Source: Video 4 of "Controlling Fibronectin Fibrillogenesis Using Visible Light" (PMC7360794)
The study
The authors coat surfaces with human plasma fibronectin, an extracellular matrix protein, seed fibroblasts on the coating and use atomic force and light microscopy to study how cells act mechanically on this layer, and how imaging conditions matter.

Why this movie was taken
To follow the fibronectin layer under living cells by time-lapse fluorescence. Human foreskin fibroblasts (HFF) were seeded on fibronectin labelled with Alexa Fluor 633, a dye excited at about 632 nm. The single greyscale channel shows only the labelled fibronectin (brighter means more signal); the cells carry no label in this channel. The medium was DMEM with 1% serum, 1 mM Mn2+ (to enhance integrin binding to fibronectin), and Oxyrase with DL-lactate (to remove reactive oxygen species and limit photo damage). Images were taken about every 30 min to keep total illumination low. The printed clock, read as h:min:s, runs from 00:05:00 to 04:30:00; times count from cell seeding/incubation. Ten frames, one panel. Scale bar 20 µm.

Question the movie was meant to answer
Does the distribution of labelled fibronectin on the surface change while fibroblasts are on it, and if so how, where and when?

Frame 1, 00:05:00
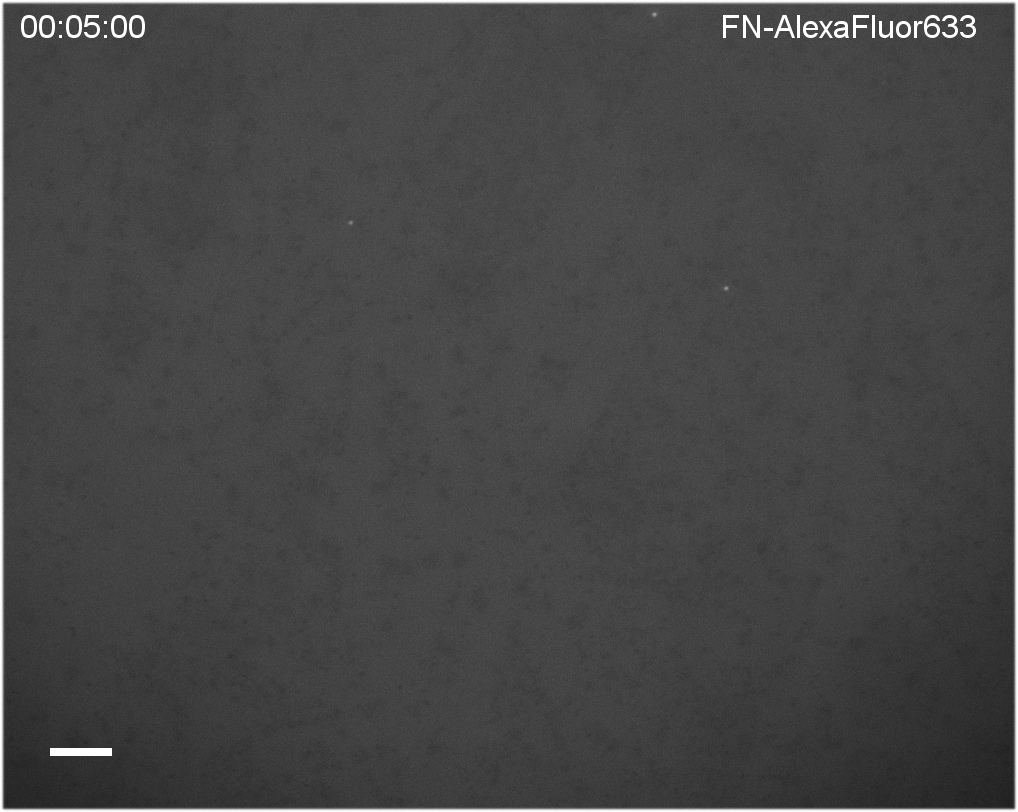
The system is a thin layer of plasma fibronectin adsorbed to a surface, with fibroblasts that have only just been seeded onto it. Fibronectin is a dimer whose RGD-containing domain is gripped by integrins, chiefly α5β1 and αv types in fibroblasts. The integrins connect through talin and other adaptors to actin, so myosin contraction can pull on the matrix. In other work, fibroblasts stretch fibronectin, exposing self-association sites, and gather it into fibrils; they can also strip it off, degrade it or internalise it. Mn2+ should favour the high-affinity integrin state and strengthen this grip. The experiment asks whether the cells' pull overcomes the layer's attachment to the surface: removal should leave dark areas, and gathered fibronectin should appear as bright streaks or clumps.

At 5 min the layer is essentially intact, with nearly even label, no fibrils and no cell-shaped cleared zones. The faint, micrometre-scale darker patches are scattered everywhere and probably reflect uneven adsorption, while the few bright specks are probably fibronectin aggregates. The darker lower corners fit uneven illumination better than fibronectin loss. The cells are unlabelled, so their positions and degree of spreading cannot be read here; this frame is the baseline for any later remodelling.

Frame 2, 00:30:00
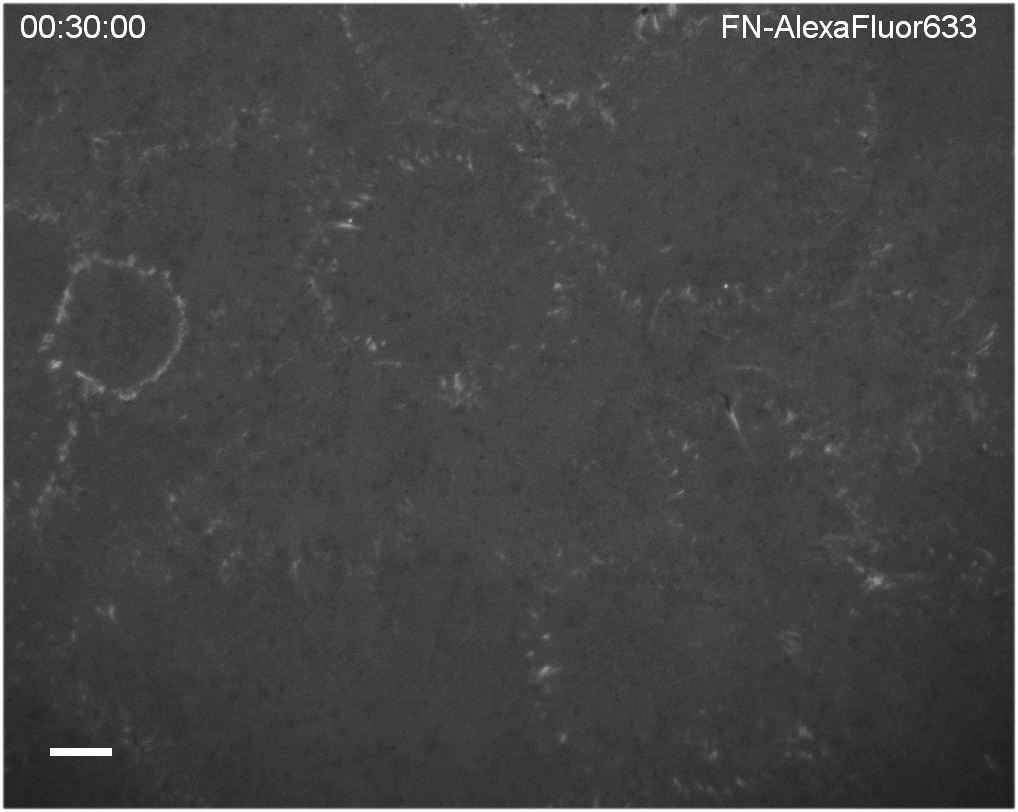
Between 5 and 30 min the fibroblasts have probably attached, spread and begun pulling on the layer, gathering fibronectin at their edges. Short bright streaks, mostly a few micrometres long, now line arcs tens of micrometres across, plus one nearly closed ring about 40 µm wide. These arcs probably trace the borders of unlabelled cells, though the ring could also enclose a gap between them.

Many streaks lie across the arc they belong to, as expected if peripheral integrin adhesions, coupled to contracting actin, drag fibronectin inward. The clearest sign of local transfer is a small dark slit at one end of a long bright streak, where fibronectin was probably peeled off and piled up next to it. Dye dequenching as fibronectin stretches could add brightness.

Most of the layer, including inside the outlines, stays as bright as its surroundings, and two original specks have not moved. Removal is therefore confined to small sites so far, with no broad clearing under the cells.

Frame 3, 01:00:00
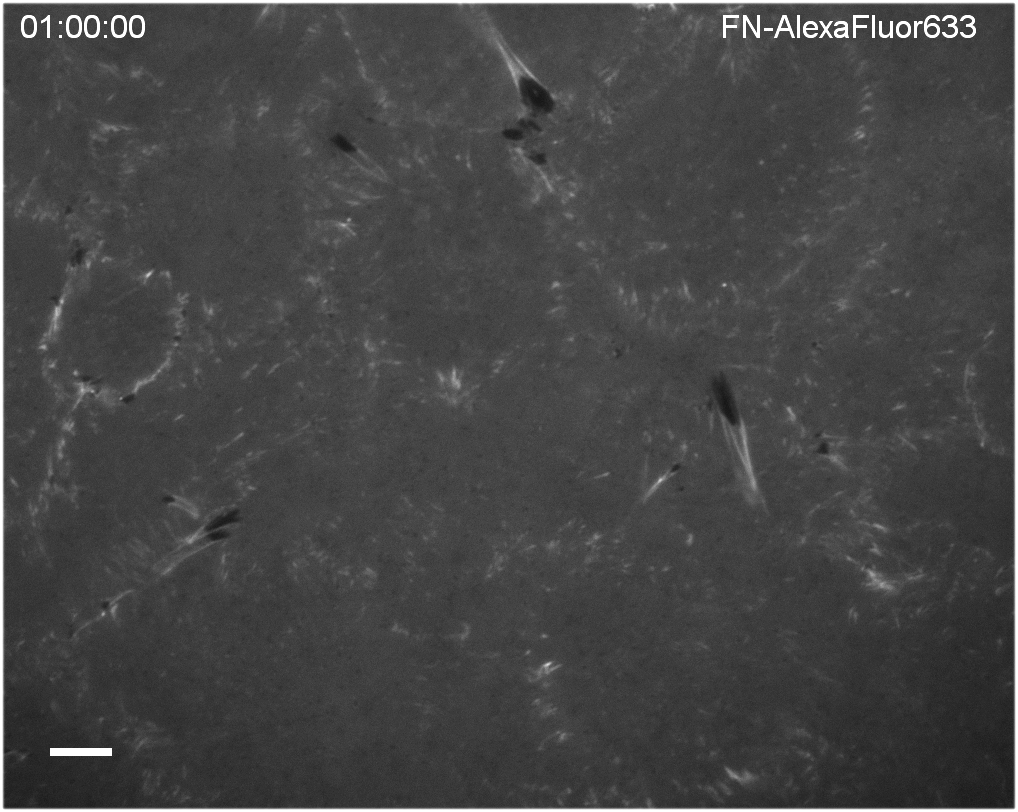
Between 30 and 60 min the fibroblasts' pull overcomes the layer's attachment at selected sites, where they peel off fibronectin and draw it into fibrils. The small slit seen earlier is now a cleared patch nearly 20 µm long. Its far end has advanced about 8 µm, while the fibrils at its other end have split into several strands reaching about 30 µm. This pairing of hole and fibrils recurs at several sites and favours actomyosin traction through integrin adhesions over proteolysis alone, which would not explain the aligned strands.

At one cluster, where only pinpoint dark spots existed before, fibrils now run from neighbouring holes in opposite directions, probably because two adjoining cells are pulling apart at their border. Small holes also dot the ring. Most other arcs carry streaks without holes, and a reference speck has not moved, so stripping is probably limited to the most heavily loaded adhesions while the rest of the layer holds.

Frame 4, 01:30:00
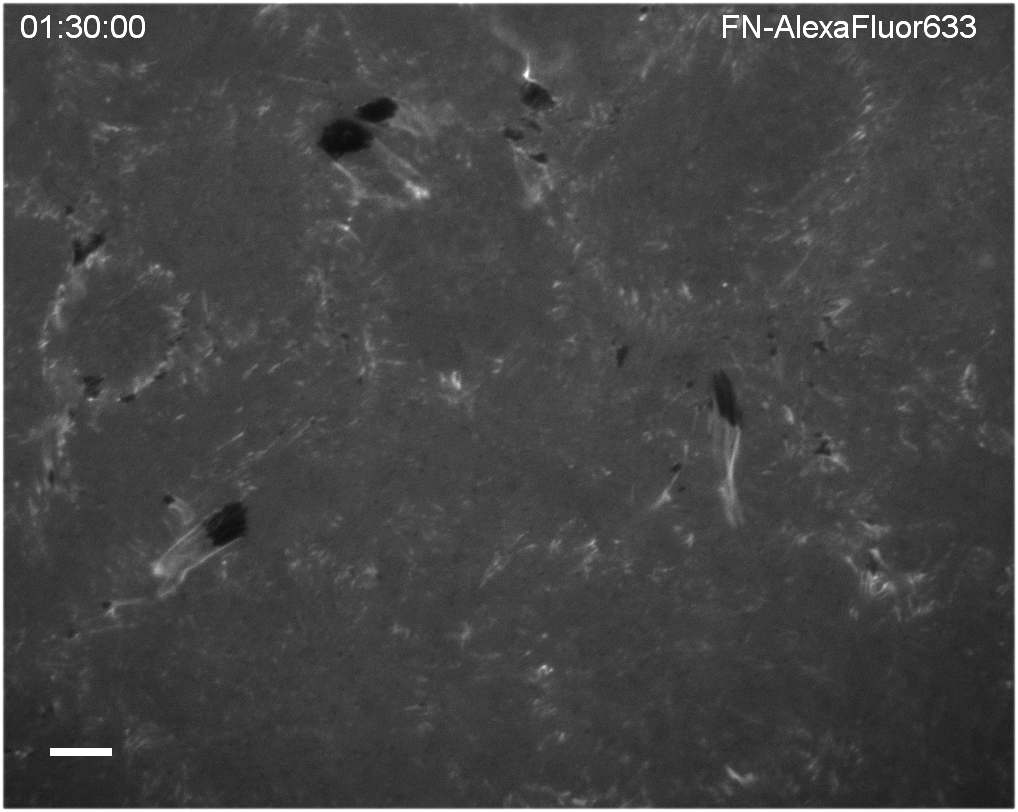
From 60 to 90 min the fibroblasts more than double the cleared area, from roughly 240 to 580 µm². Most of the loss surrounds slits that had just opened, so pull there probably now exceeds the layer's attachment over wider areas. The fastest loss is at a formerly 9 µm slit, now a patch about 18 µm long with a second large hole beside it. Fibronectin from there runs as strands to a bright clump about 25 µm away, consistent with the cell hauling detached sheet inward and compacting it. At another site, separate slits have merged into one hole, again with fibrils gathered at their far end.

Two older large holes behave differently. The one that began as the first slit widens a little while its strands bundle and swing sideways. The large hole at the paired-pull site shortens from about 13 to 9 µm: its border next to the fibril falls back, faint stripes return inside, and the fibril goes from straight to kinked and blurred. The cell probably shifted or eased its grip, letting stretched fibronectin recoil over part of the bare surface. Smaller holes have enlarged beside the ring and elsewhere, but most of the layer and its peripheral streaks remain in place.

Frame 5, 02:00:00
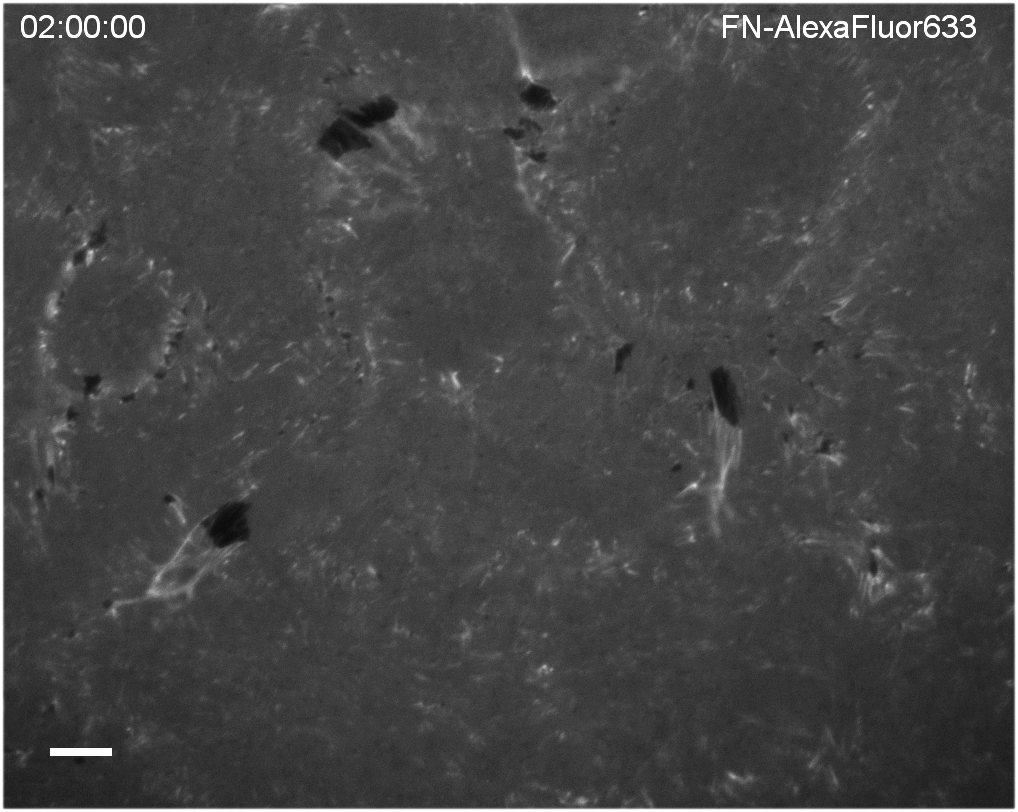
From 90 to 120 min the fibroblasts mostly rework fibronectin they have already freed, while stripping spreads through many small sites. The kinked fibril above the paired-pull site is straight again, so a cell probably kept or regained its grip and retensioned it; complete release at 90 min now looks less likely. On the opposite side, separate strands and their clump have given way to a thin line along the probable cell border.

At the fastest-clearing site, the second hole lengthened until the two nearly joined, yet the long strands and clump gave way to shorter, fainter wisps. The cell probably let go or redistributed that material, though lifting out of focus or uptake could also dim it. Elsewhere, fibrils from one old hole joined into a loop reaching a neighbouring small hole.

Small holes now bead the ring's border and a nearby arc, and a central one grew from about 7 to 10 µm, so more peripheral adhesions are detaching fibronectin.

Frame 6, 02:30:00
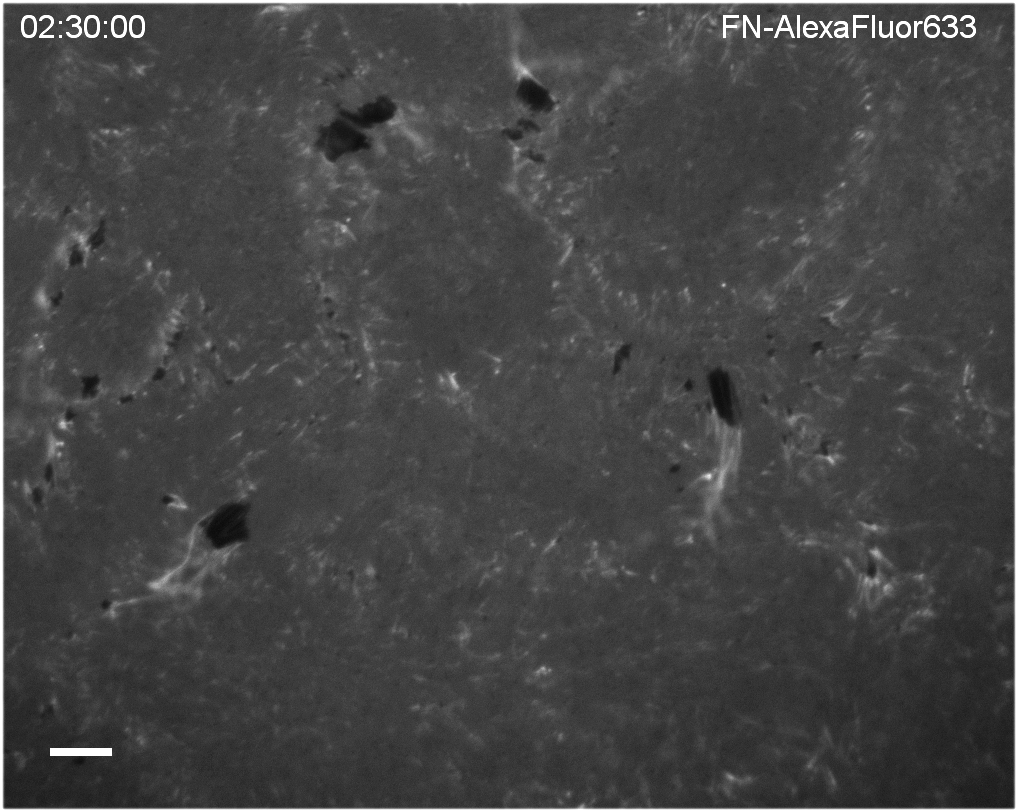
From 120 to 150 min the fibroblasts strip little new fibronectin; they mostly move or slacken what they have already freed, so traction probably shifts between adhesions. The clearest transfer is on the ring's outer flank, where a small hole has enlarged while the bright fibronectin beside it moved about 3–4 µm outward and blurred, as if a cell outside the ring pulled it away. On the opposite flank, a comb of streaks lies just inside its holes, so pull there seems to be inward. The ring therefore may not be one cell's outline; different cells could act on its two sides.

Elsewhere, strands from two older holes now bow or kink, including the fibril retensioned at 120 min, which suggests fluctuating grip rather than lasting recovery. Yet the hole beneath that fibril has lengthened from about 11 to 13 µm toward it and emptied further, so the cell still drags on the sheet there while the freed part bends. At the fastest-clearing site, the strands have faded further, and a thin bridge still separates the two holes. The other large holes keep nearly the same borders, so the surrounding layer still holds.

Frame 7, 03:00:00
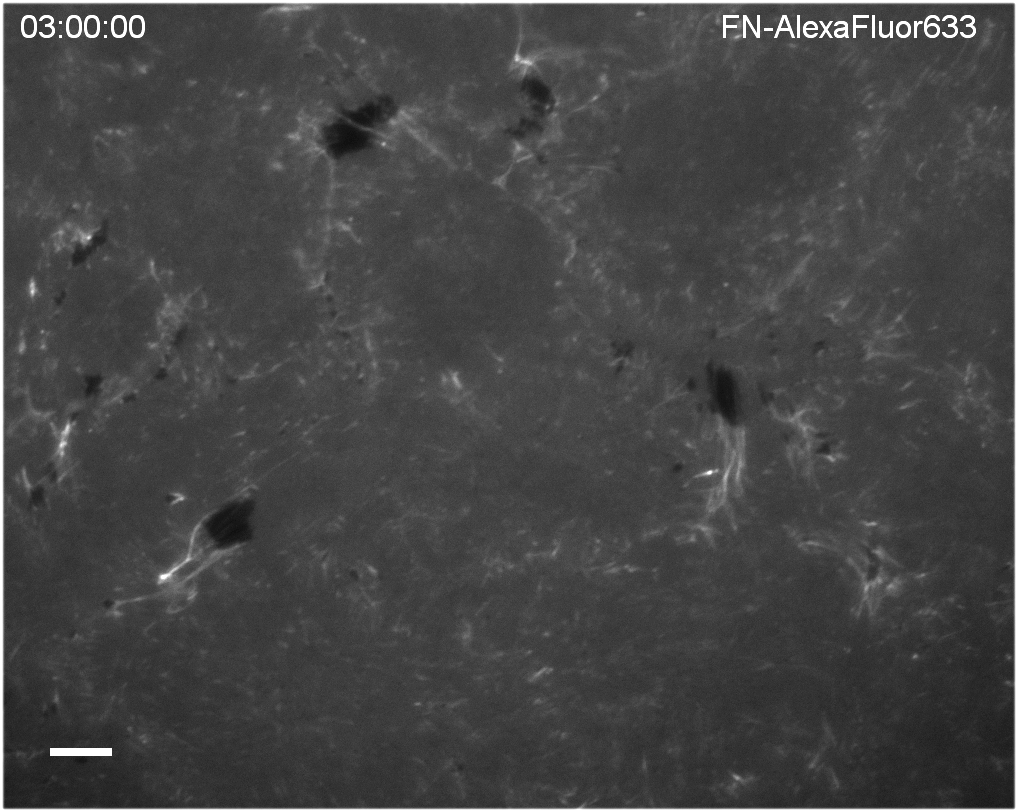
Between 150 and 180 min the fibroblasts gather already-freed fibronectin into longer, branched fibrils, while limited stripping enlarges a few holes. The upright hole, the one begun at the first slit, has widened from about 8 to 10 µm as a strip beside it peeled away. At the fastest-clearing site a thin bridge still separates the two holes, now drawn out as a strand that runs beyond them; one fibril runs about 40 µm from the hole edge, and others stretch toward the paired-pull site. On the ring, the bundle that lay across two neighbouring holes has been drawn aside, leaving a single slit roughly 15 µm long with fibronectin bunched beside it.

Fibronectin is also being bundled. The loop at one old hole has tightened toward a bright node, probably under renewed cell traction, and the ring's comb of streaks has become a tangled mesh. In other work, cell-generated tension exposes fibronectin self-association sites [PMC5741729], which could help join such strands.

Fibrils look sharper while hole edges look softer, so focus probably sits slightly higher and the fibrils lie above the surface. The fading reported at 150 min may therefore have been partly defocus rather than lost fibronectin. For the same reason, the lighter interiors of several holes here cannot be read as refilling.

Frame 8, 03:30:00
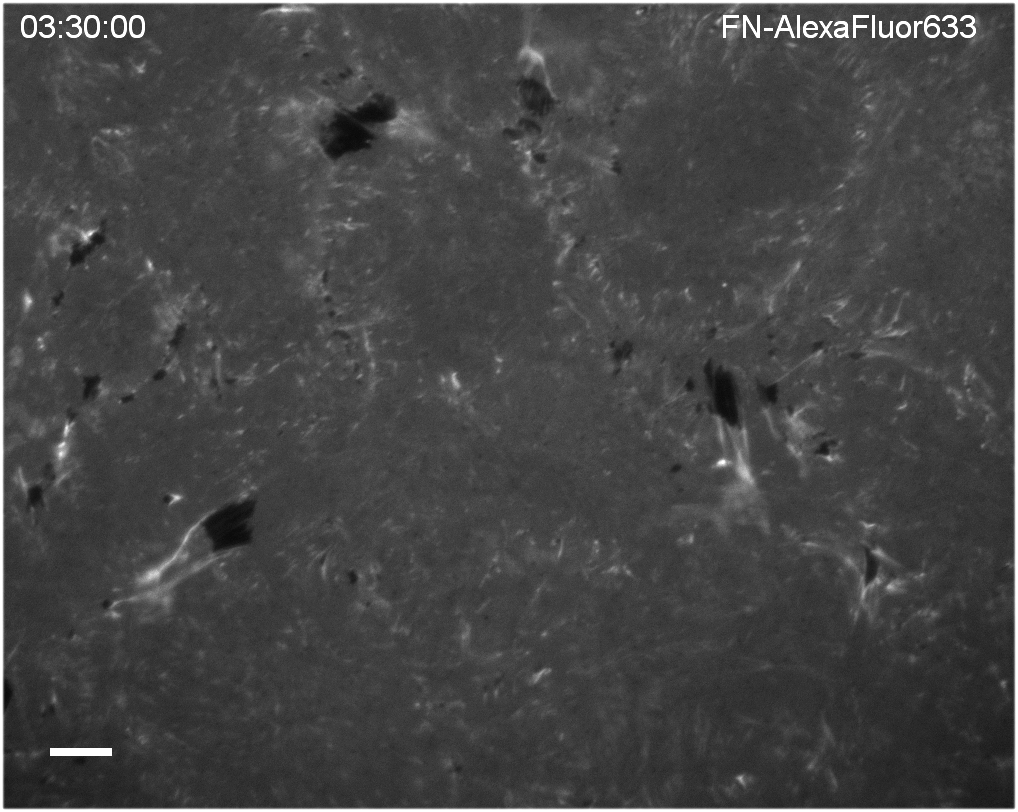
The fibroblasts continue to strip fibronectin at small sites, while freed fibrils are retensioned, regrouped or lost from view. Beside the upright hole, a neighbouring small hole has roughly doubled to about 6 µm, and farther along the same probable border a slit has opened to about 10 µm, with fibronectin bunched along its edges. The upright hole itself has changed little, but its several strands now converge into two thick bundles ending in a diffuse fan, probably as a cell gathers them under traction.

At the old looped site, a kinked strand has straightened into a smooth arc and its compact node has spread, so tension there was probably redistributed. At the fastest-clearing site, the roughly 40 µm fibril is gone from view, and the bridge between the two holes has thinned to a faint strand, so they are now nearly one. A new cleared patch about 10 µm long shows at the field's edge.

Hole edges are sharp again while several fibrils blur, so focus is probably back near the surface. This supports fibrils lying above it, and makes release, uptake and defocus hard to separate for the missing fibril. With the surface in focus, the large hole at the paired-pull site is still lighter and more striped inside than at 150 min, so some fibronectin has probably been drawn or has recoiled back across it. The other large holes stay dark and grow only modestly.

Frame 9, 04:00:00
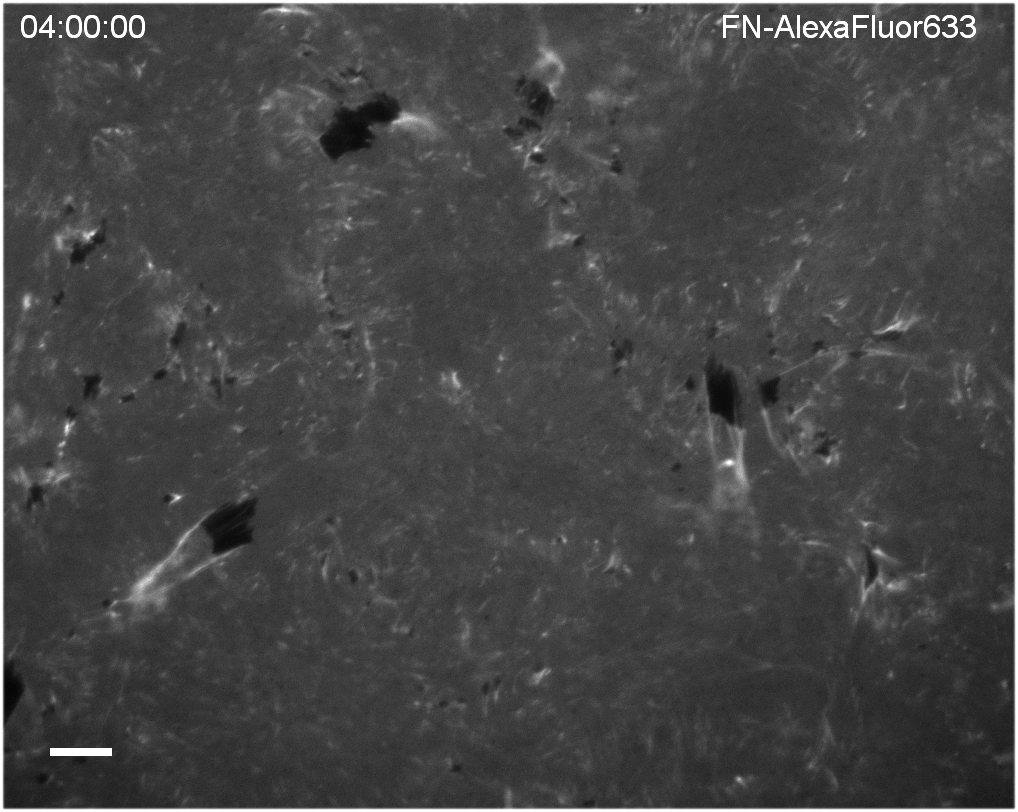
The fibroblasts resume stripping at several sites while pulling freed fibronectin into straighter strands, so the layer is still yielding at 4 h. The largest gain is a hole at the field's edge, which has about doubled in visible length, to about 20 µm. The upright hole keeps its width of about 10 µm but has lost the pale seam left inside it. Its converging bundles now run more parallel, and their diffuse fan has narrowed, probably as a cell draws its grip together. From the small neighbouring hole, a continuous fibril now runs about 25 µm the same way, suggesting one cell pulls on both.

Farther along that border, loose streaks have gathered into a bright comb beside a new slit about 9 µm long, another paired loss and gain.

At the fastest-clearing site the last crossing strand is gone from view, so the two holes are now one. At the old looped site the strands have straightened, consistent with renewed tension. The clump above the paired-pull site has shifted sideways about 6 µm, and strips of fibronectin now lie across the upper part of the hole below it, leaving a small dark remnant on its far side. That hole has probably been partly covered again by dragged or recoiling fibronectin, whereas the others stay clear and most of the layer remains attached.

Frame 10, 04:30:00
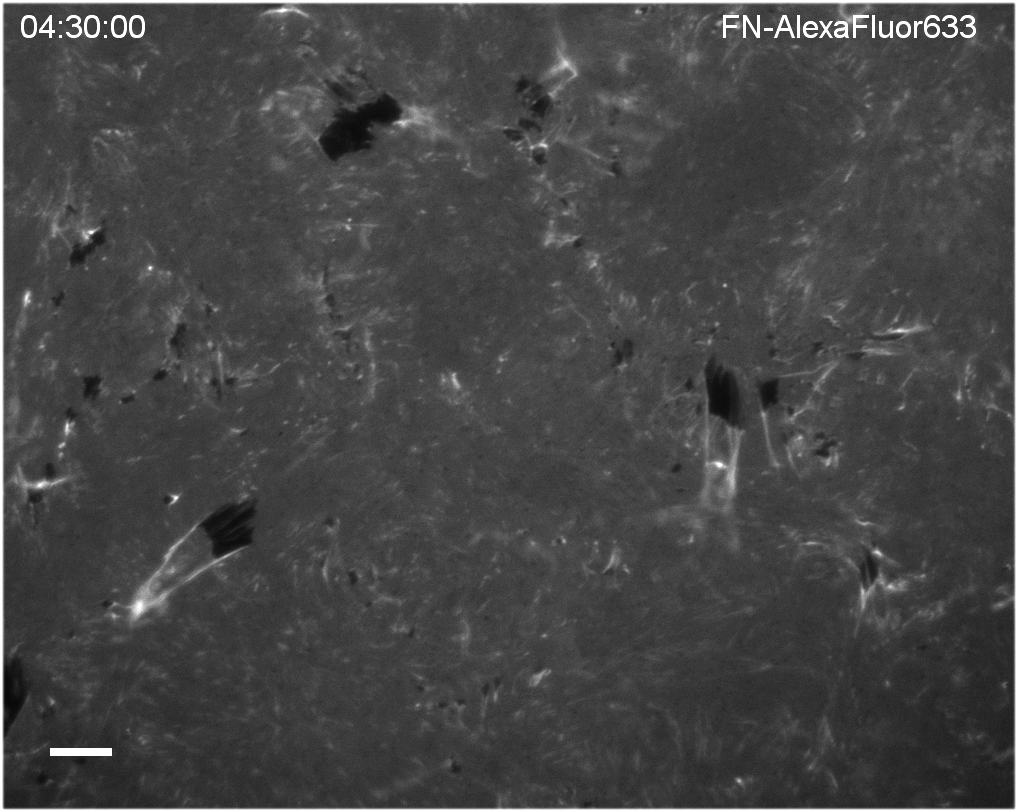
The fibroblasts now mostly tighten and compact fibronectin they have already freed, with only modest new stripping. At the old looped site, the two strands have straightened and their diffuse end has condensed into a bright node while the hole itself is nearly unchanged, so traction is probably bundling existing material. Near the ring, loose streaks have likewise drawn into a bright bar between two small holes. Slightly sharper focus may contribute, but not the changed strand geometry.

Pull also shifts direction. The curved fibril from the small hole beside the upright one is now straight, the clump above the paired-pull site has become a sharply bent fibril, and the comb farther along the border has flattened into streaks that partly cover its slit. Below the bent fibril, more strips lie across the paired-pull hole, now broken into separate dark patches, so freed fibronectin can return over bare surface when its pull changes.

Fresh loss appears as streaky dark gaps beside the fastest-clearing hole and as lengthening of the hole at the field's edge, to about 25 µm. After 4.5 h, remodelling thus remains local: cleared surface is under 2% of the field, the other large holes stay open and most of the layer stays attached.

